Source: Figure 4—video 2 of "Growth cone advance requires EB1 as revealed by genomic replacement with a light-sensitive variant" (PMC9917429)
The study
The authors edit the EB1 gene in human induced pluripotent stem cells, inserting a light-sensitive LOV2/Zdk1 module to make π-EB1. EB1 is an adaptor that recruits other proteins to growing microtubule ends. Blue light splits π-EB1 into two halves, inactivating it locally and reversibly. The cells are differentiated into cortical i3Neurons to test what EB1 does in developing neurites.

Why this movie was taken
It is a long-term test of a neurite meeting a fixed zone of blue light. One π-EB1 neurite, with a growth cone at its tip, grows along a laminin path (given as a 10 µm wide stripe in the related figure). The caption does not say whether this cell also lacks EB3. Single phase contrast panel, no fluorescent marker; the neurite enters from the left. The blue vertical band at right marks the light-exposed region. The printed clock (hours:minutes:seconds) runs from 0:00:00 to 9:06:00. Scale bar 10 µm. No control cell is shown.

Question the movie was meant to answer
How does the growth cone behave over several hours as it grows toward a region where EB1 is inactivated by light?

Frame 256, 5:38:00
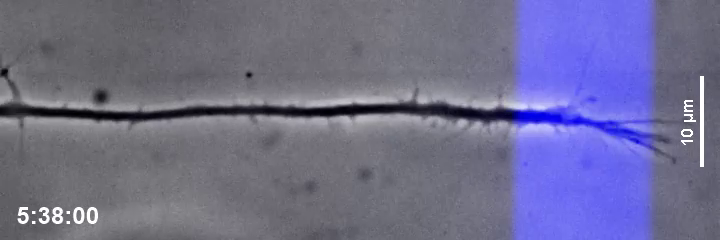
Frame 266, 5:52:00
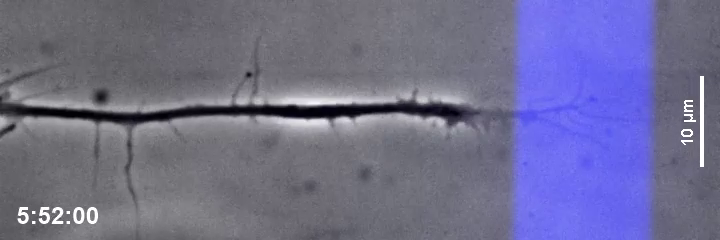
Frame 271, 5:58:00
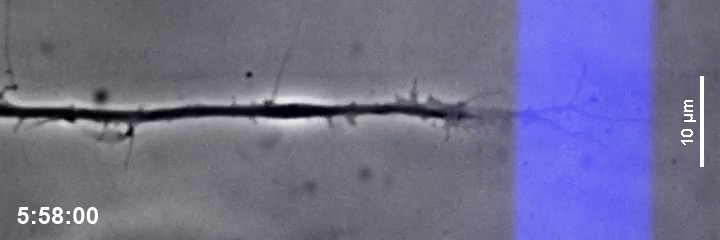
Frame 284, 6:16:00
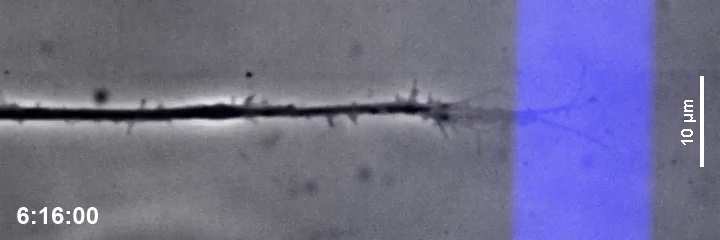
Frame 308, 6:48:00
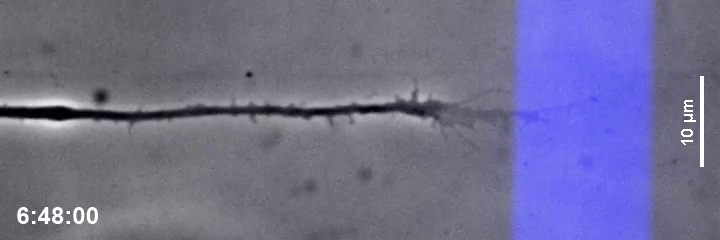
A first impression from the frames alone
A swelling travels slowly rearward through an anchored shaft after the third collapse. Seen: after the core withdraws near 5:42, a dense, haloed thickening forms behind the tip. It moves tens of micrometres toward the cell body over about an hour, at roughly 0.5-0.7 µm/min, and is still near the field edge at 7:00. Short spikes keep their places as it passes, and the shaft left behind is thinner. Known: motor-driven organelle transport is usually much faster. Inference: this is a contractile or bulk-flow wave of displaced cytoplasm, membrane or buckled microtubules. The tip starts sprouting strongly only about when the swelling nears the field edge, so restart may depend on mechanical relaxation or return of material.

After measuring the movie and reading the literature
Collapsing nerve tip sends bulge back down shaft
In one nerve fibre that collapsed three times at a blue-light barrier, one collapse sent a clear bulge sliding back along the fixed shaft at about half a micrometre per minute, and weaker backward movements followed the other two.

What causes the bulge, what it contains and whether light is needed are untested: this is one unlabelled cell with no matched control. What is seen is firm. When this pi-EB1 neurite collapses near 5:42, the withdrawn core gathers into a dense, haloed thickening that travels along the shaft to the field edge. With repeated frames removed it moves at 0.52 µm/min over more than 30 µm, far above a shuffled-time null. Lateral spikes do not move as it passes, the core end creeps by only a few micrometres, and the shaft left behind is thinner. The first reader's observation is confirmed, for one of three collapses.

The kymograph adds that the shaft's inner features follow the tip. In three of four advance windows they clearly move forward at 0.25-0.30 µm/min, and after all three collapses something moves rearward, strongly only once. In the first cycle a swelling goes back to about 23 µm, stops, and comes forward behind the regrowing tip. That turn-round was seen once.

The best account is slow bulk sliding of the inner core, with a local pile-up, inside an anchored tube. In the paper's tubulin movie, one lit neurite shows tip, loop and bundle shifting rearward together and coiling behind. The speed matches published microtubule retrograde flow, and nocodazole is known to cause bulk retraction of the distal axon. Against it, a mass-balance estimate of core speed never reached the speed of the swelling and was near zero behind it mid-way, and two speed estimates for the first episode disagree. A stretching core or a travelling contraction remains possible.

The proposed link to restart matches one of two testable restarts. In the first cycle the tip turns at about 4:18 with the swelling still mid-field, and the swelling turns about 16 minutes later. The field edge has no biological meaning.

The source paper displays the thickening in Fig. 4D but marks and discusses only growth-cone retraction, though it suggests contractility may spread beyond the light. None of four other movies shows a travelling bulge; two are too short, and one dark retraction gave only mild, reversible thickening. Bulk motion is known; what is left as new is a discrete pulse leaving a nearly still tip. Labelled tubulin and membrane with myosin or dynein inhibition would decide.

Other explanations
1. Travelling wave of actomyosin contraction or an actin wave running rearward, about 28%. For: pulse faster than the estimated core flow, near-zero flow behind it mid-way; retrograde actin waves from growth cones exist; the authors suggest raised contractility. Against: ordinary neurite actin waves move 2-3 µm/min, nearly all forward, and look like growth cones; this bulge is smooth and 4-6 times slower; the reversal fits material better. The speed of retrograde actin waves was not found in the passages read.
2. One large organelle or vacuole carried by motors, about 5%. Against: slow, forms out of withdrawn core, total shaft darkness rises then falls.
3. Whole-shaft sliding including membrane, under 2%: spikes do not move.
4. Drift, focus or display artefact, under 2%: fixed marks stable, ridge far above null. Repeated frames were removed.
5. Direct light damage, about 3%: shaft lies outside the drawn band, but stray light was not measured and there is no control cell.

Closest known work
Nearest: PMC5544698 (opened). Bulk forward motion of microtubules and phase-dense material during growth, bulk rearward motion of the distal axon after nocodazole. Same: slow, tip-coupled, sign reverses, follows loss of microtubule assembly. Left as new: a discrete bulge that keeps moving back with a nearly stopped tip (1 of 3 collapses) and one turn-round.
PMC9635824 (opened): whole microtubule array flows to the soma at 0.53 µm/min (0.23 in axons), even without retraction. Same speed; labelled patches, no swelling or collapse trigger.
PMC9635826 (opened): microtubule network moves both ways as a whole, about 0.1 µm/min.
PMC3705140 (opened): in collapsing NG108-15 cones microtubules condense into a bulb that moves back with the retracting tip; here the bulge leaves the tip.
PMC4805541 (opened): actin waves widen neurites; faster, forward.
PMC13538037 (opened): retrograde actin waves from growth cones; actin label, unpolarised neurons.
PMC3907036 (opened): loss of a microtubule polymerase causes myosin-dependent retraction; no swelling in passages read.

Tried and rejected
Whole-shaft sliding. Drift and repeated frames. Restart requiring exit of the swelling (fails in 1 of 2 testable restarts). Rigid core slide at swelling speed (mass-balance speed too low). First tracker seed for the earlier swelling locked onto the distal shaft and was discarded; re-seeding at the turning point worked. Single-ridge tracking of the last collapse faded into noise. Slant-stack distal of the main swelling gave -0.20 but barely above null (600 against 448), third advance marginal (79 against 69): neither relied on. Dark movie: roughly 12-16 µm retraction thickened the shaft modestly and a bead went slightly back then forward with the tip, no travelling bulge; one event at 5 min sampling is a weak negative. Fig4-video1 template tracks after frame 62 drifted and were not used. In the 7:00 spike comparison a -76 px match beat zero (r 0.81 against 0.74), probably because new sprouts had appeared; not used.

